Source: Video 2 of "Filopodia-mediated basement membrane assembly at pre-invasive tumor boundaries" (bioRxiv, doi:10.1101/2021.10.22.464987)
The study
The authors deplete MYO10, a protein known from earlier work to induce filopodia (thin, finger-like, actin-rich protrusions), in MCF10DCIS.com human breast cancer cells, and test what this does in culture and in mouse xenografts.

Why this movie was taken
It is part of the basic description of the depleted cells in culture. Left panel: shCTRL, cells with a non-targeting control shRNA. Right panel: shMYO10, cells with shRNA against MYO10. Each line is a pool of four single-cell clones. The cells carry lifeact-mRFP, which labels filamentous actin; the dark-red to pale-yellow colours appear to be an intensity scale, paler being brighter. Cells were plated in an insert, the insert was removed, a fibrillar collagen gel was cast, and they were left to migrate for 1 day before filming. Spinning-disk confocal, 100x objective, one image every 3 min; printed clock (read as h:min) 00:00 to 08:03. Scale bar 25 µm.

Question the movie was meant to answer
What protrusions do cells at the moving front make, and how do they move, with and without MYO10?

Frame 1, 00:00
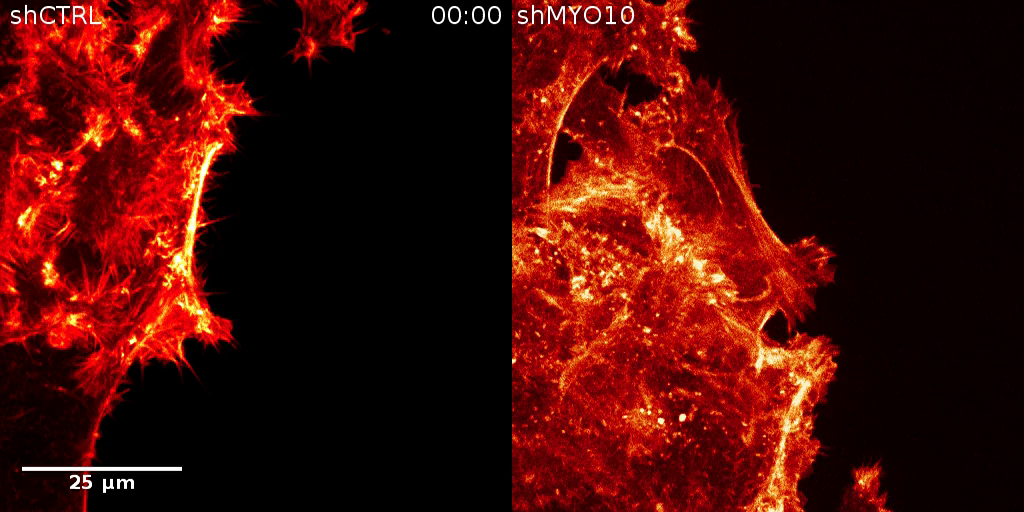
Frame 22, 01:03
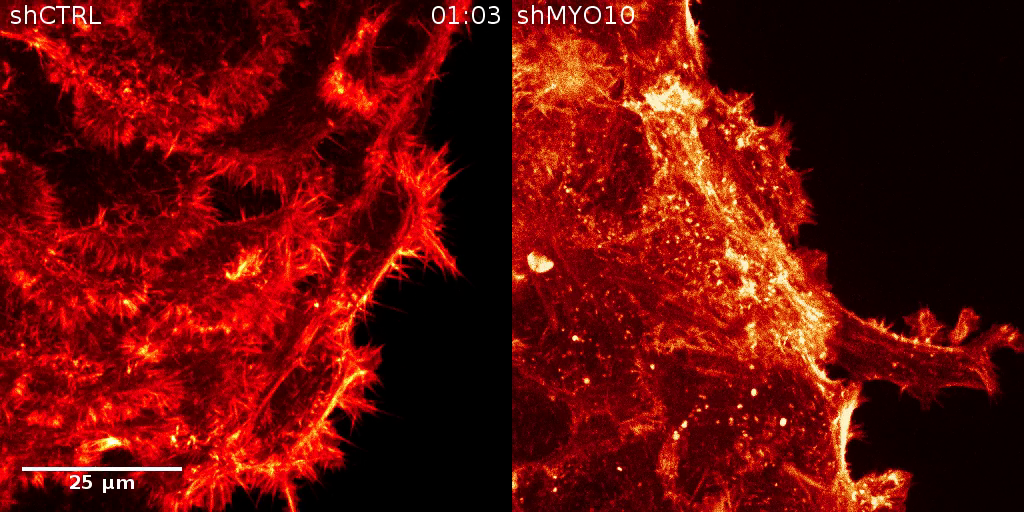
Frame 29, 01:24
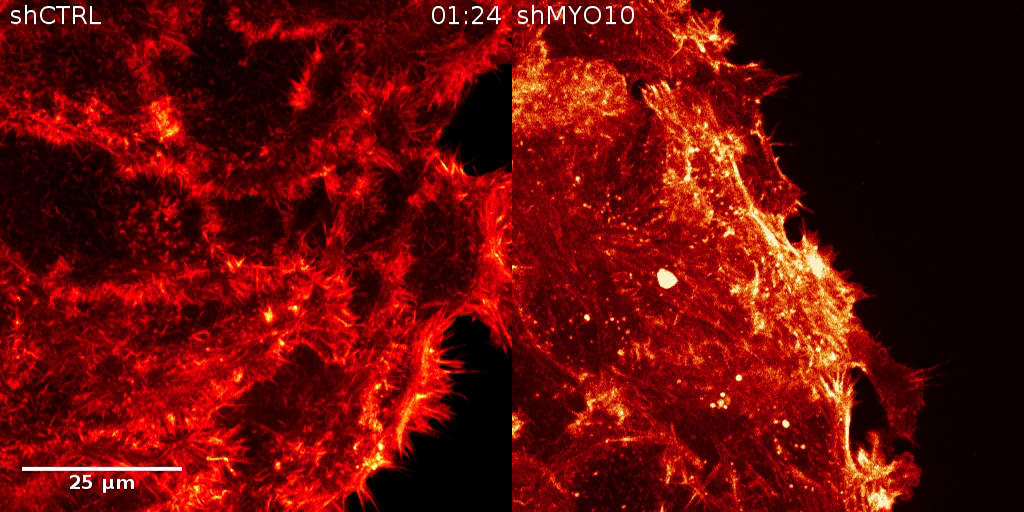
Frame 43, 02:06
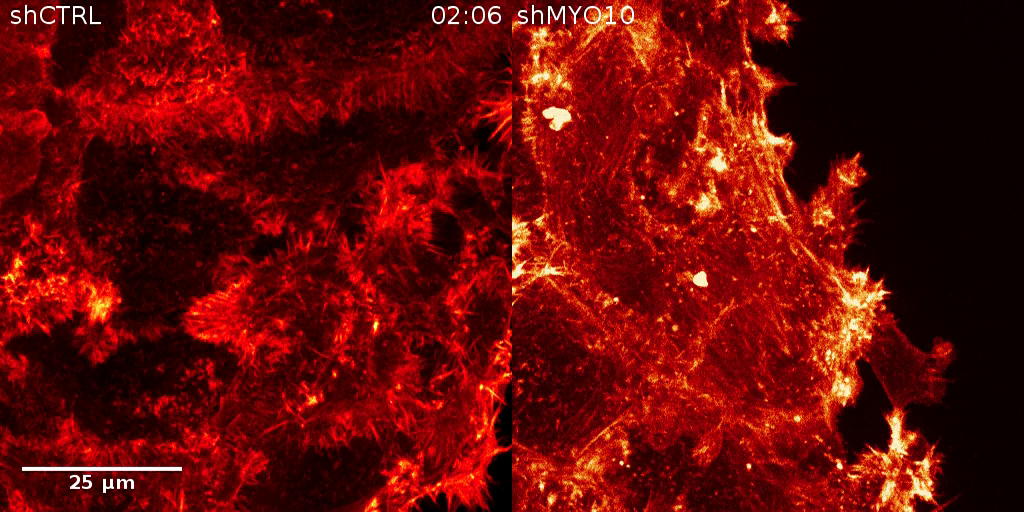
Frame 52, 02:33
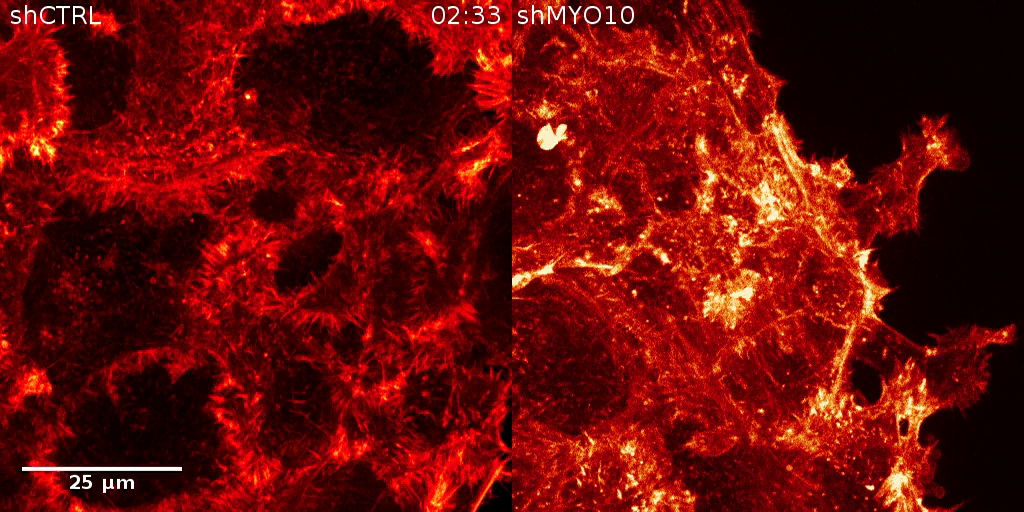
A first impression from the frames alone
Concave actin cables carry spikes in the control front but are nearly bare after MYO10 depletion. Seen: at 00:00–00:27 the control's bright concave cable still projects separate spikes along its length, and by about an hour it has broken up and reformed. In the MYO10-depleted sheet, concave arcs (for example 02:51–03:12, 04:36, 05:48–06:12) are long and smooth and last for hours. Their residual spikes sit mainly on convex lobes and process tips. Inference: MYO10 loss may not thin spikes evenly. It may remove them mostly from tensed, concave edge, leaving a MYO10-independent set on protruding lobes. Bare arcs with no anchoring filopodia could also explain why those stretches lag. An average spike count would hide this pattern.

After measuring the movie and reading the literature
Concave cell-front arcs lose spikes without MYO10
In one movie of a breast cancer cell front, inward-curving stretches of edge carried thin actin spikes in control cells but were often nearly bare in MYO10-depleted cells; much of this is what a general loss of spikes would give, because inward-curving edge has fewer spikes in both lines.

The tests that would settle this, many fields per line, MYO10 re-expression and imposed edge curvature, cannot be run here. Everything below is one field per line, and no other movie opened resolves spikes.

Control spikes project from most of the edge, including the bright, nearly straight cable of the first half hour. In the MYO10-depleted sheet smooth, inward-curving arcs run between lobes with short spikes. The first reader proposed that MYO10 loss strips spikes mainly from concave, tensed edge.

The contrast on arcs is there. Of concave arcs longer than 10 µm, 5 of 55 control arc-frames were nearly bare against 104 of 155 shMYO10, with the same direction in three other valid settings. It is not absolute: counting only spikes over 1 µm, 21 of 55 control arcs are bare too, and within the first 1.5 h only 16 of 36 shMYO10 arcs are. Individual arcs are interrupted by lobes; I saw none bare for hours.

Selective loss is not needed to explain most of this. Concave edge is poorer in spikes in both lines: concave to convex, 0.130 to 0.336 per µm in control and 0.034 to 0.124 in shMYO10. Convex edge loses heavily as well: 37% remains, against 26% on concave edge. The ratio of ratios is 0.70-0.82 for all spikes, with two of four intervals excluding 1, and 0.82-1.02 for spikes over 1 µm, where none does. Matched in time it is 0.86-1.25 for all spikes. Thinning control arcs at random by the convex loss predicts about half bare (0.50-0.55 in three settings, 0.20 in the fourth); 0.61-0.67 and 0.31 were observed, above the predicted interval in two of four settings. A small extra concave loss therefore remains possible, but shorter spikes, unequal display scaling or migration state could produce it.

The suggestion that bare arcs lag was contradicted: concave edge advanced faster than convex edge in both lines, partly because bays fill. Tension, anchoring and MYO10-independent spikes were not tested.

The paper plots the average fall in density and length (Fig. 1B, S1C,E) and describes a lamellipodial switch; I found nothing by edge geometry. Cables at concave and protrusion at convex epithelial fronts are known, and MYO10 knockdown lowers edge but not dorsal filopodia in HeLa. The authors' fixed fields, more than 45 per line, could be re-scored by curvature; I expect near-proportional loss.

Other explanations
1. Selective MYO10 dependence of concave spikes (first reader). For: ratio of ratios 0.70-0.82 at >0.6 µm, full movie; 0.65-0.81 in two of four settings at >1 µm, time-matched. Against: 0.82-1.02 with all intervals including 1 at >1 µm, full movie; 0.86-1.25 time-matched at >0.6 µm; substantial loss on convex edge too. About 12%.
2. Detection and display. For: panels scaled differently; shMYO10 has a pedestal and haze; its counted spikes are shorter (median ~0.9 vs 1.1 µm), so more fall below cut-off; opening fills concave notches. Against: the line difference is visible and holds at thresholds 32 and 50. Plausible for the small interaction; about 10% for the whole difference.
3. Field, clone mix or migration state. Each pool has four clones; control advances 0.3-0.5 µm/min and is followed 1.5 h, shMYO10 is slow and followed over 6 h. Bare arcs are commoner over the whole shMYO10 movie (104/155) than in its first 1.5 h (16/36), which favours some role for time or state. About 8%.
4. 'Bare arcs lag for want of anchors': measured and contradicted. Concave points advance fastest in both lines (control 0.51 vs 0.31; shMYO10 0.075 vs -0.01 µm/min), partly because bays fill. Anchoring itself is untested.

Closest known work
Nearest: PMC10482382 (opened in passages): MDCK colony edges form actin cables at concave fronts and focal adhesions at convex fronts, from which lamellipodia/filopodia may extrude. Same: cable/concave versus protrusion/convex. Differs: no MYO10, no spike counts in the passages read.
PMC12495483 (opened in passages): MYO10-knockdown HeLa lose edge filopodia; dorsal density unchanged. Same: site-dependent loss. Differs: edge versus dorsal, not curvature.
PMC12527913 (opened in passages): lamellipodial crawling at convex, purse string at concave MDCK gap edges; no MYO10 in passages read.
PMC5725431 (opened in passages): Myo10 knockout, ~50% fewer filopodia per mm of retinal vascular front; no curvature.
PMC3994776 (abstract only): actomyosin cable and filopodia together at wound edges.
Left as new: spike density by edge curvature with and without MYO10, here descriptive and from one field per line.

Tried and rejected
Threshold 20 (contour follows haze). First segmentation counted dark cells inside the sheet as outside, replaced in a check. 'Bare arcs lag': contradicted. One bare arc lasting hours: not seen. Selective loss: thinning and time-matched tests mostly do not require it. Videos 1 and 3 as replicates: cannot resolve spikes. Intervals resample time, or spikes on the observed arcs, within one field and understate the uncertainty.

